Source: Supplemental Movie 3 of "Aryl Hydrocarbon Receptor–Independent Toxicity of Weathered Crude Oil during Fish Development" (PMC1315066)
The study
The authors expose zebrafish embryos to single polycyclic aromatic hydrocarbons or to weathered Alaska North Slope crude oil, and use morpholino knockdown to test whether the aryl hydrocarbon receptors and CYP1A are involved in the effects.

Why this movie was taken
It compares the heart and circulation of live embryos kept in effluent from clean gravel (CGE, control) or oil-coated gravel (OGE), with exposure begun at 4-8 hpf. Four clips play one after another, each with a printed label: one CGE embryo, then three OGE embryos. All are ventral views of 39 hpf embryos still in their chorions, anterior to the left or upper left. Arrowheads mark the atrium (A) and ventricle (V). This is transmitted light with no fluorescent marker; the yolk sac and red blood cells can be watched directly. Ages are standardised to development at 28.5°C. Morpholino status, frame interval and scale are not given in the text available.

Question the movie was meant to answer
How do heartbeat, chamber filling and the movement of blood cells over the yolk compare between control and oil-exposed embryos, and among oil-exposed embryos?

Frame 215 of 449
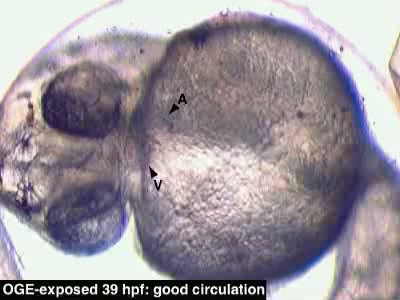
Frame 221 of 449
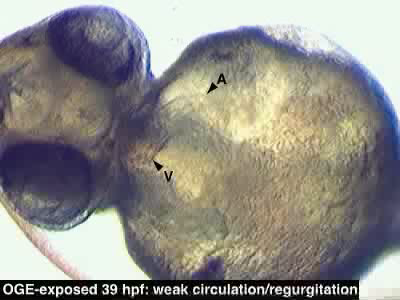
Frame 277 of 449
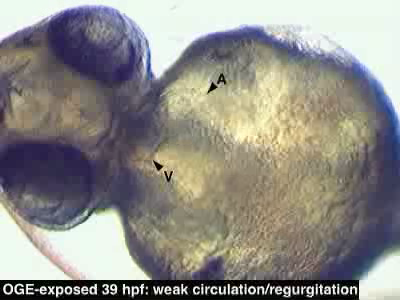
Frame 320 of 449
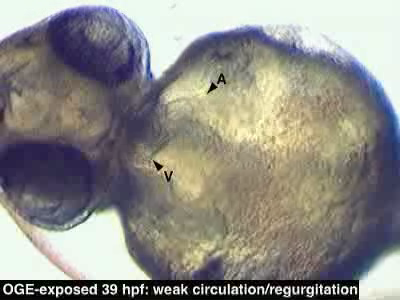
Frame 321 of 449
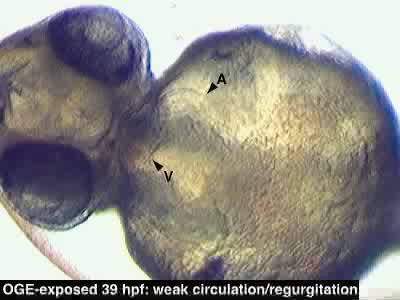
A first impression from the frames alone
Venous red cells step backward during each atrial contraction, while net flow stays forward. Red cells advance as the atrium re-expands, stall, and edge back as the atrial wall drops toward the head cleft. On both flanks the backward step points away from the heart, so it is not whole-body rocking. Backflow within the heart is normal at this age, but here it reaches the yolk veins, unlike in the control and the good-circulation sibling. The atrium may be expelling part of its volume upstream because the ventricle accepts too little or the inflow end does not narrow.

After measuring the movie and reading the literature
Weak oil-exposed heart pushes blood backward into yolk
In one oil-exposed embryo labelled weak circulation, red blood cells on both sides of the yolk moved away from the heart in most atrial contraction steps and back toward it on refilling, which the authors had already reported as atrial regurgitation.

Two parts of the first reader's claim do not stand. Net forward flow could not be shown: my scores were near zero and a simulation proved them unreliable for slow drift. 'Each' contraction cannot be claimed either, with about 3.4 frames per beat and compression that freezes blocks.

The backward step itself is there, in the single weak-circulation embryo filmed. I removed body motion, read the atrial cycle from its wall, and asked which way the red cells moved. Upper and lower flanks moved away from the heart together in 19 of 26 contraction steps, against 4 of 27 refilling steps. The upper flank is clearest (24 of 26). The lower flank is weaker (19 of 26), and in frames with little body sway it mostly stalls. The right-hand sheet (20 of 26) fails a stricter null (p=0.23) and is also outward in 14 of 27 refilling steps.

This embryo rocks with its heartbeat, so rocking was the rival to beat. It rocks left on contraction while upper and right cells go right, and the flanks move in opposite vertical directions. The same measure on static yolk and the eye finds no significant phase effect, and simulated rocking does not reproduce it.

The good-circulation sibling stays forward in both phases. So does the main sheet of the control, but a second control strip does not do so cleanly: 11 of 30 and 11 of 24 steps point away. With one control, a small normal backstep is not excluded. The other movies add no second case: one oil-exposed embryo shows no reversal and another is ambiguous, and the method can miss cells that oscillate in place.

The simplest biology is that the contracting atrium returns some of its blood through the inflow to the yolk. Why is untested: a ventricle that accepts too little and an inflow end that fails to narrow would look alike.

The authors already report it. Their text calls regurgitation from the atrium into the yolk sac the usual first and mildest sign, citing this movie. The legend names it in this clip, Figure 5F counts embryos with it, and the label is printed on the frames. A later paper describes reversing flow between atrium and ventricle as normal before valves form, which is within the heart. What is left as new is a phase-sorted count in one embryo. Interest is low.

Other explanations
1. Whole-body rocking (about 3%): real and cardiac-locked, but leftward on contraction while upper and right cells go right, flanks opposite in y, static regions null, simulated sway within ±14.
2. Frame-rate aliasing or codec freezing (about 4%): distorts speed and net flow; it does not readily give outward motion on two flanks tied to atrial state, and the good-circulation clip with similar sampling shows no reversal. Not excluded without faster imaging.
3. Local squeezing of the yolk (about 5%): residual static motion 0.1-0.25 px against cell steps of about 2 px; on the right yolk it points left on contraction.
4. Ordinary venous pulsatility at this age: CGE main sheet and good clip slow in one phase without reversing, but CGE n=1 and its upper strip is unclear.

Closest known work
PMC1315066 (source; passages, legends, Figures 4-5 and supplement text opened) is the nearest: same embryo, same phenomenon, same interpretation. Left as new: only the phase-sorted count.
PMC2773122 (passages opened): reversing flow in normal zebrafish, most pronounced at the AV canal on days 2-3; inside the heart, with no yolk-vein backflow in the passages read.
PMC4414579 (word search for regurgitation, retrograde, circulation: no match).
PMC4674699 (mahi, crude oil; opening only, not opened).

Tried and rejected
Whole-window optical flow mostly showed body sway.
Whole-clip-median correlation gave only a zero peak from codec freezing.
All-pairs net flow was incoherent in the weak clip.
Kymographs were too coarse to read single steps.
The first synthetic check had an undefined phase sign and was redone: oscillation plus drift recovered with the right sign (r about -0.7), sway null, in-place oscillation NOT recovered, net drift biased. Nulls in the no-circulation clip (away 15/25 and 17/26) and Movie 2 OGE are therefore weak.

